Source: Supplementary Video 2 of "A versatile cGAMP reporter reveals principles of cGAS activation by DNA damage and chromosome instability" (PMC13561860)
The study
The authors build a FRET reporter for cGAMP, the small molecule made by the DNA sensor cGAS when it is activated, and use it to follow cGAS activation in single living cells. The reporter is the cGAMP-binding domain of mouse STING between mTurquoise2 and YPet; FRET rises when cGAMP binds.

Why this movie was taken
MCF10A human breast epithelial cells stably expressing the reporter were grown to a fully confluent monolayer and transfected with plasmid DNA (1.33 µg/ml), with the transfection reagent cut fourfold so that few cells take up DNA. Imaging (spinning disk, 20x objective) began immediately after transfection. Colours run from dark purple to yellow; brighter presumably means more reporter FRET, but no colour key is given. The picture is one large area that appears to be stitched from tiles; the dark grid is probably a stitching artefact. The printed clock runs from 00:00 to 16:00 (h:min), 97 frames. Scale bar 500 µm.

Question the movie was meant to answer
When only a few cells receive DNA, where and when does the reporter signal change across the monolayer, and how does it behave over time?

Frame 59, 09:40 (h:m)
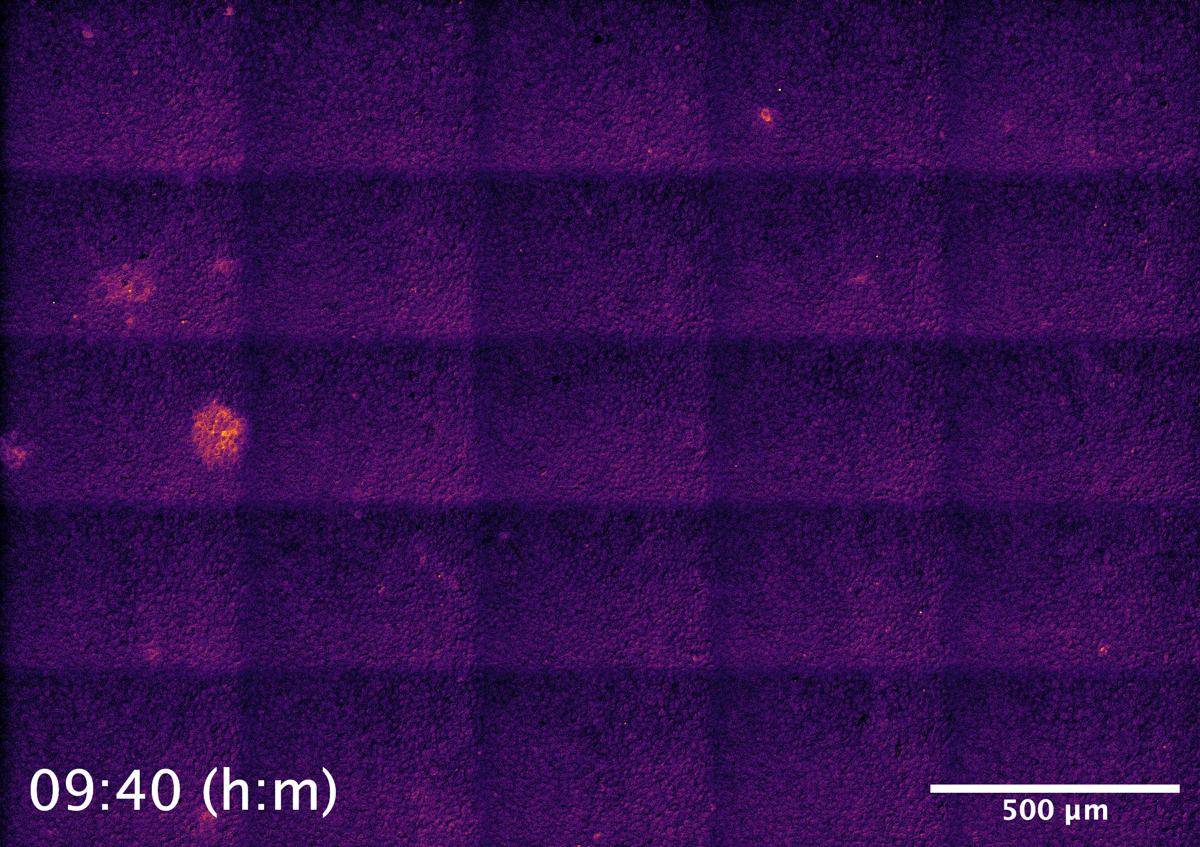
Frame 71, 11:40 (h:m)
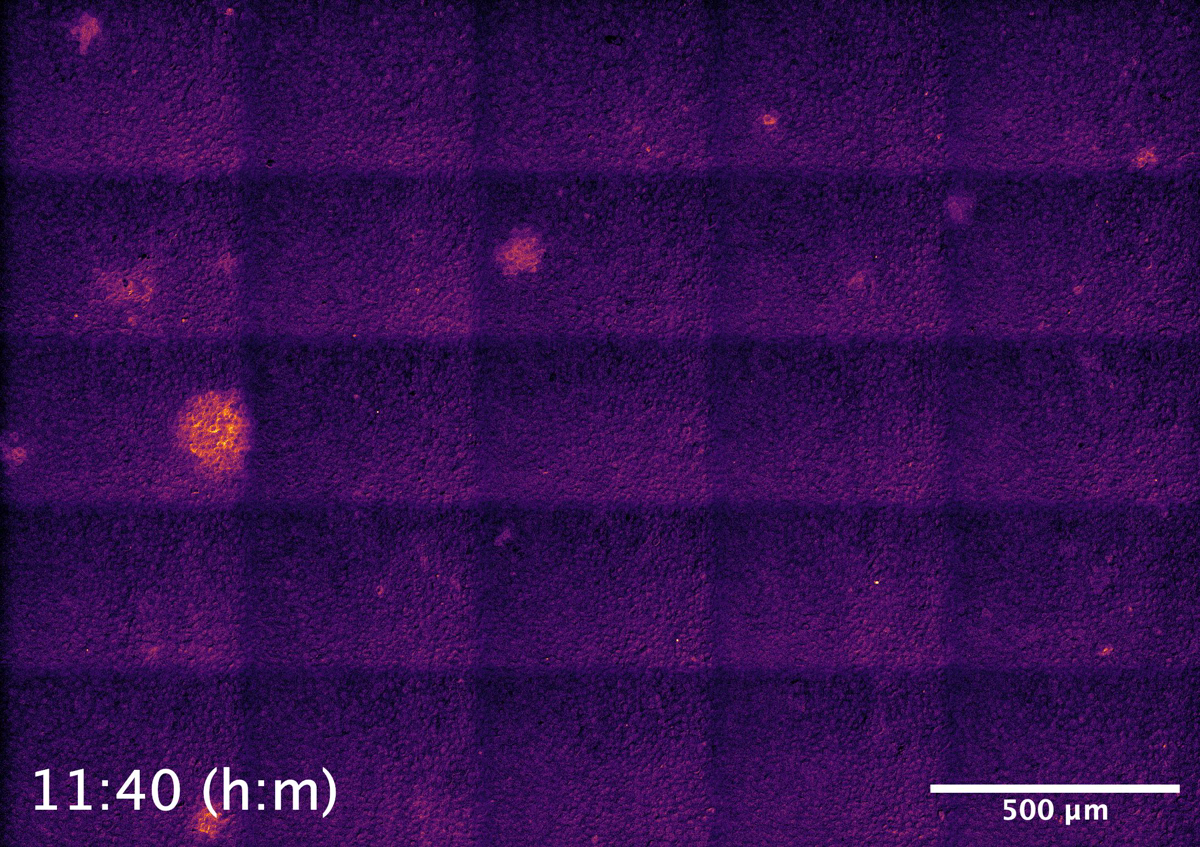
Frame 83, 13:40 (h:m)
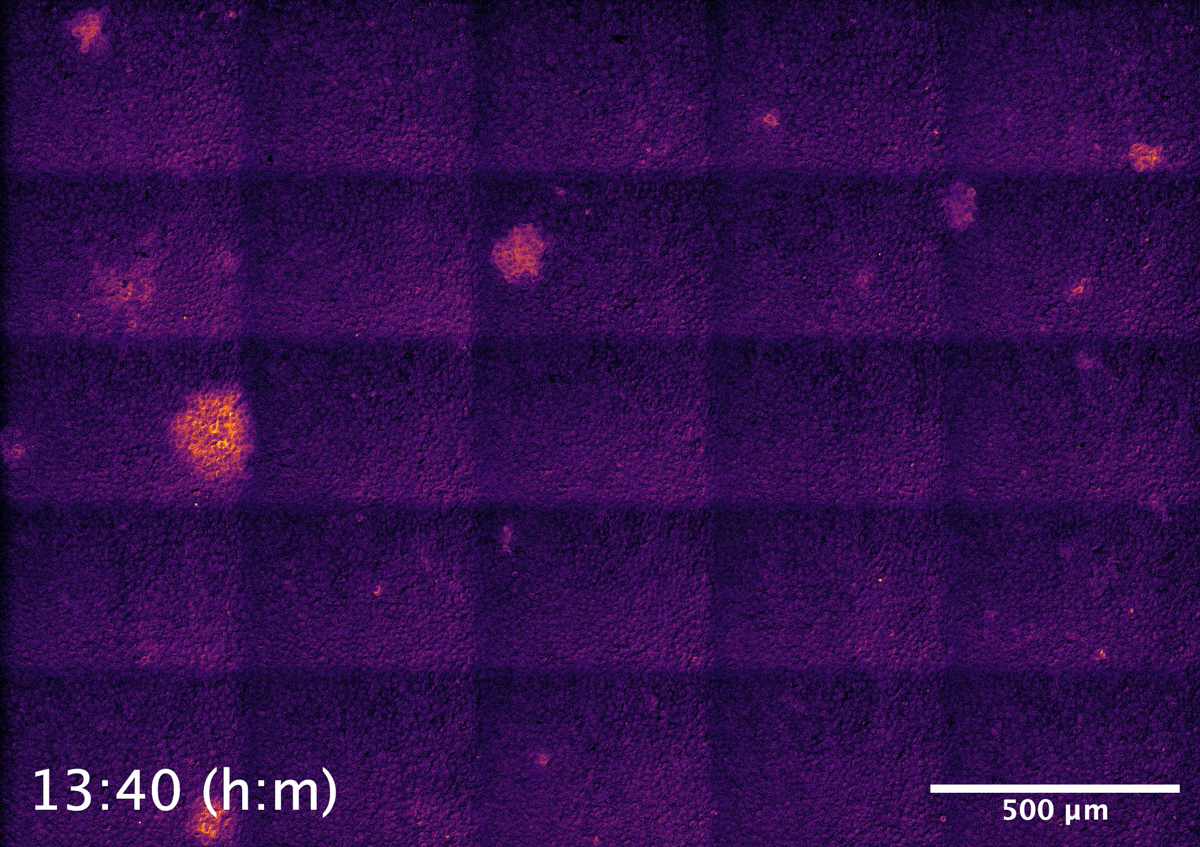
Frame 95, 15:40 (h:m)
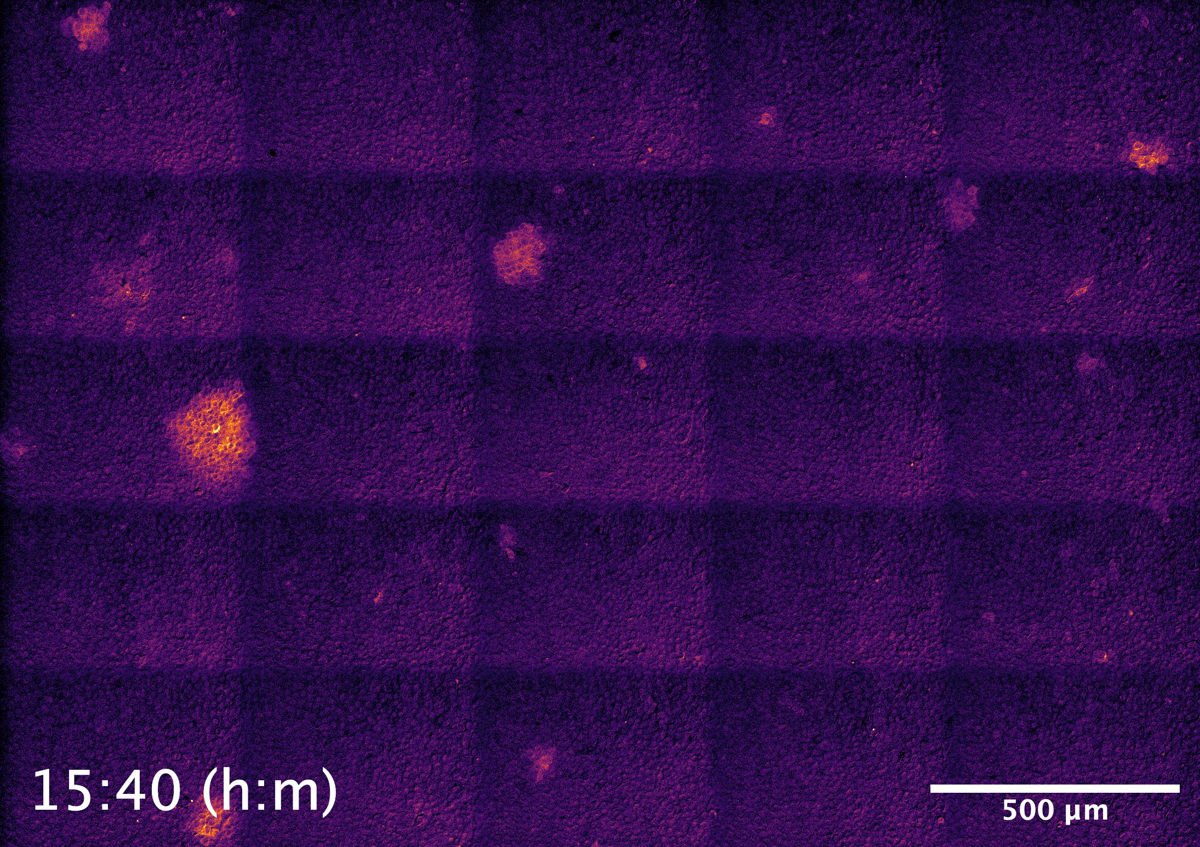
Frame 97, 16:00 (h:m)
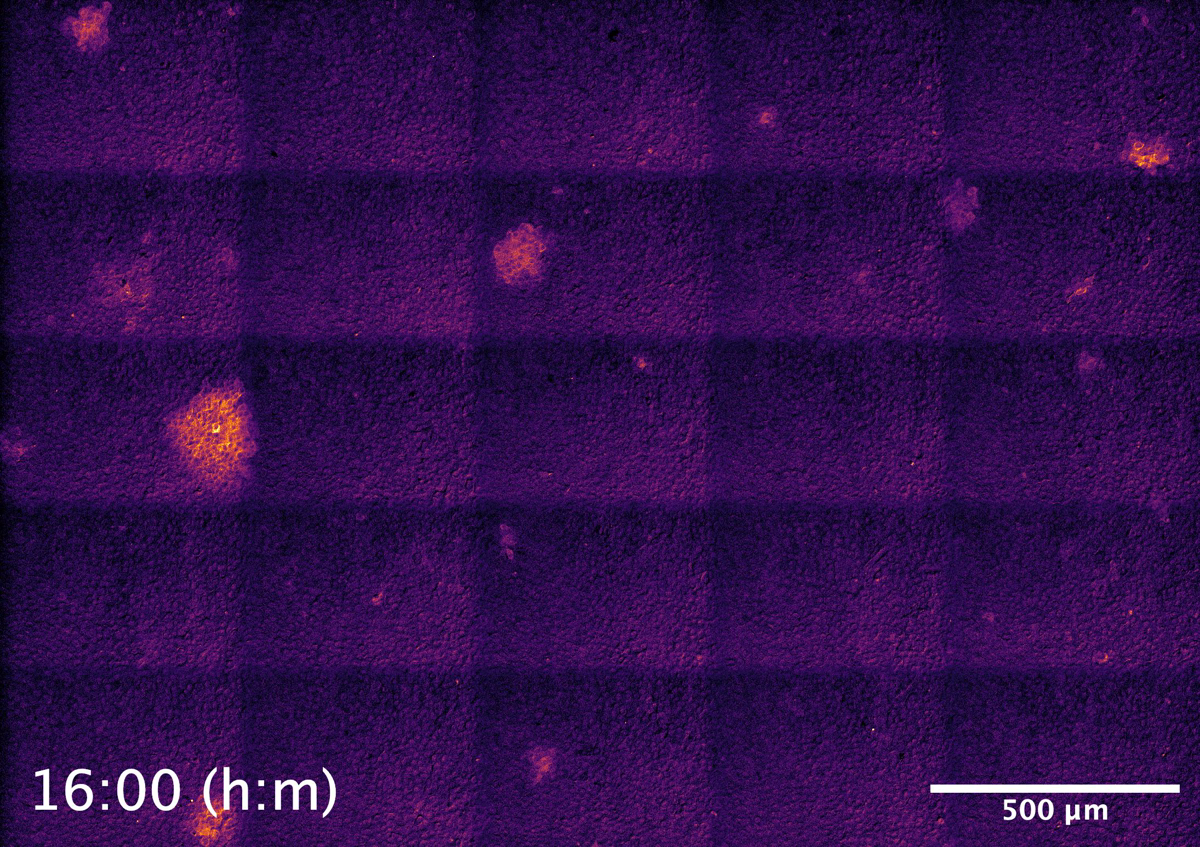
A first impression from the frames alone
The front slows strongly while the interior stays bright for more than eight hours. Seen: the patch adds area at a broadly similar rate until about 11:40, adds less than half as much in the next two hours, then only creeps, yet its interior does not dim. Inference: an active relay, in which each recruited cell starts making cGAMP, would tend to keep the front moving steadily, so the slowing argues for passive sharing from a limited source. Supply may match export and dilution, or STING and the reporter may bind cGAMP tightly, delaying the front and holding the signal. The reporter itself may therefore shape the spread it measures.

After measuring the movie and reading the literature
CGAMP patches stop spreading but stay bright
When a few cells in a sheet receive DNA, the signal for the alarm molecule cGAMP spreads to neighbours and in four of seven patches nearly stops within hours while the centre keeps at least nine-tenths of its brightness; the paper already reports the stall.

The key tests of mechanism cannot be run on these movies: none varies reporter or STING level, and none stops cGAS after a patch has formed. What can be tested is whether patches stall and stay bright.

When only a few MCF10A cells take up DNA, each becomes the centre of a patch of cGAMP signal. Of seven patches that start during the movie, four nearly stop (last-two-hour speed at most 6% of their own peak), two have slowed to 14-24%, and the youngest has not slowed. In the largest, area grows by about 5,200-5,500 µm2/h until 11:40, then 1,967, then 947; its radius slows earlier, from 20 to 12, 3.5 and 1.6 µm/h. Its edge profile freezes and all four sides stall, so the tile seam is not to blame.

The first reader's second point needs narrowing. The large patch does not dim, but the other three stalled patches do, slightly, by 4.5-8% from their maxima. All four keep at least 92%. Eight hours applies only to the first cells lit.

A stall was not repeated elsewhere: the one testable focus, in Video 1, stays bright but grows to the end, in a layer with gaps.

The interpretation is partly supported. In approximate simulations of two patches, a local source with spreading and loss fits better than the relay tested in both. A relay that runs down was not modelled, and the youngest patch is equally consistent with constant speed. Adding slow release by the reporter improves the fits only a little, and the best fits still keep the source on for nearly all of the recorded time. I therefore withdraw my earlier suggestion that a short burst held by the reporter would do equally well. Slow release may still help: the related BioSTING sensor releases 2'3'-cGAMP with a half-life of about two hours. That the reporter shapes the spread itself is untested.

The paper already reports the stall, attributes it to dilution with each cell layer, describes individual traces and averages, shows gap-junction dependence, and proposes slow off-kinetics. Fig. 2 could not be opened; the supplement pages viewed show nothing on spreading. A different sensor shows outward waves at 10-20 µm/h. What remains is a modest measurement: how far each patch has slowed and how well its centre holds. The useful experiment is spread at different reporter and STING levels, with a cGAS inhibitor added to a stalled patch.

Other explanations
1. Active relay: about 0.1. The relay model tested fits worse in 2 of 2 foci and constant radius speed fits worse than saturation in A and B; but G, the youngest focus, is fitted about as well by constant speed (rms 0.61 against 0.60), and a relay that runs down or is switched off was not modelled. 2. Reporter or STING binding limits the front: about 0.25 as a contributor; untested. Adding binding improves A a little (6.15 to 5.72) and B hardly (3.37 to 3.33), at the cost of two parameters. 3. Loss or patchiness of gap junctions: about 0.2 as a contributor; not tested here, though the paper offers junction differences as a partial cause of variability. 4. Tile seam, shading, threshold or clipping: under 0.05. 5. A dish-wide event at one clock time: about 0.05; 1 of 7 foci (G) still advances at 6-8 µm/h when A and B have nearly stopped.

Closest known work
Nearest: PMC13561860, the source (opened): same movie, same slowing, dilution explanation, gap-junction dependence, slow off-kinetics proposed. Left over: per-focus numbers for slowing and core persistence, and a frozen edge in one patch. PMC7363834 BioSTING (opened): same mouse STING domain, 121-min release, warns that declines in 2'3'-cGAMP may be poorly resolved; no spreading in passages read. PMC11962129 SIRF (opened): wave of STING activation at 10-20 µm/h in HEK293T and under 5 µm/h with a lower radius in HeLa; different sensor, stalled bright patches not seen in passages read. PMC6989113 (opened): connexin-dependent cGAMP transfer to macrophages; no front. PMC13594856 review (opened): no front dynamics in passages read. Ablasser 2013 (PMC4142317): not opened, known only from citations.

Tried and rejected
Tile seam (all four sectors of A stall). Clipping. Threshold dependence. Common clock-time stop (G still growing). Constant-speed and square-root fronts for A and B. My earlier reading that a limited burst trapped by the reporter fits B: withdrawn, because its 5.5-h source covers almost all of B's 6.1 observed hours and the same model on A chose a source longer than the movie. My earlier count of C as clearly saturated: withdrawn, it still moves at about a fifth of its peak speed. Left-edge focus J: no usable core trace. Frame-1 patch: predates the response and its area measure spilled into background, so only its fading core is used.

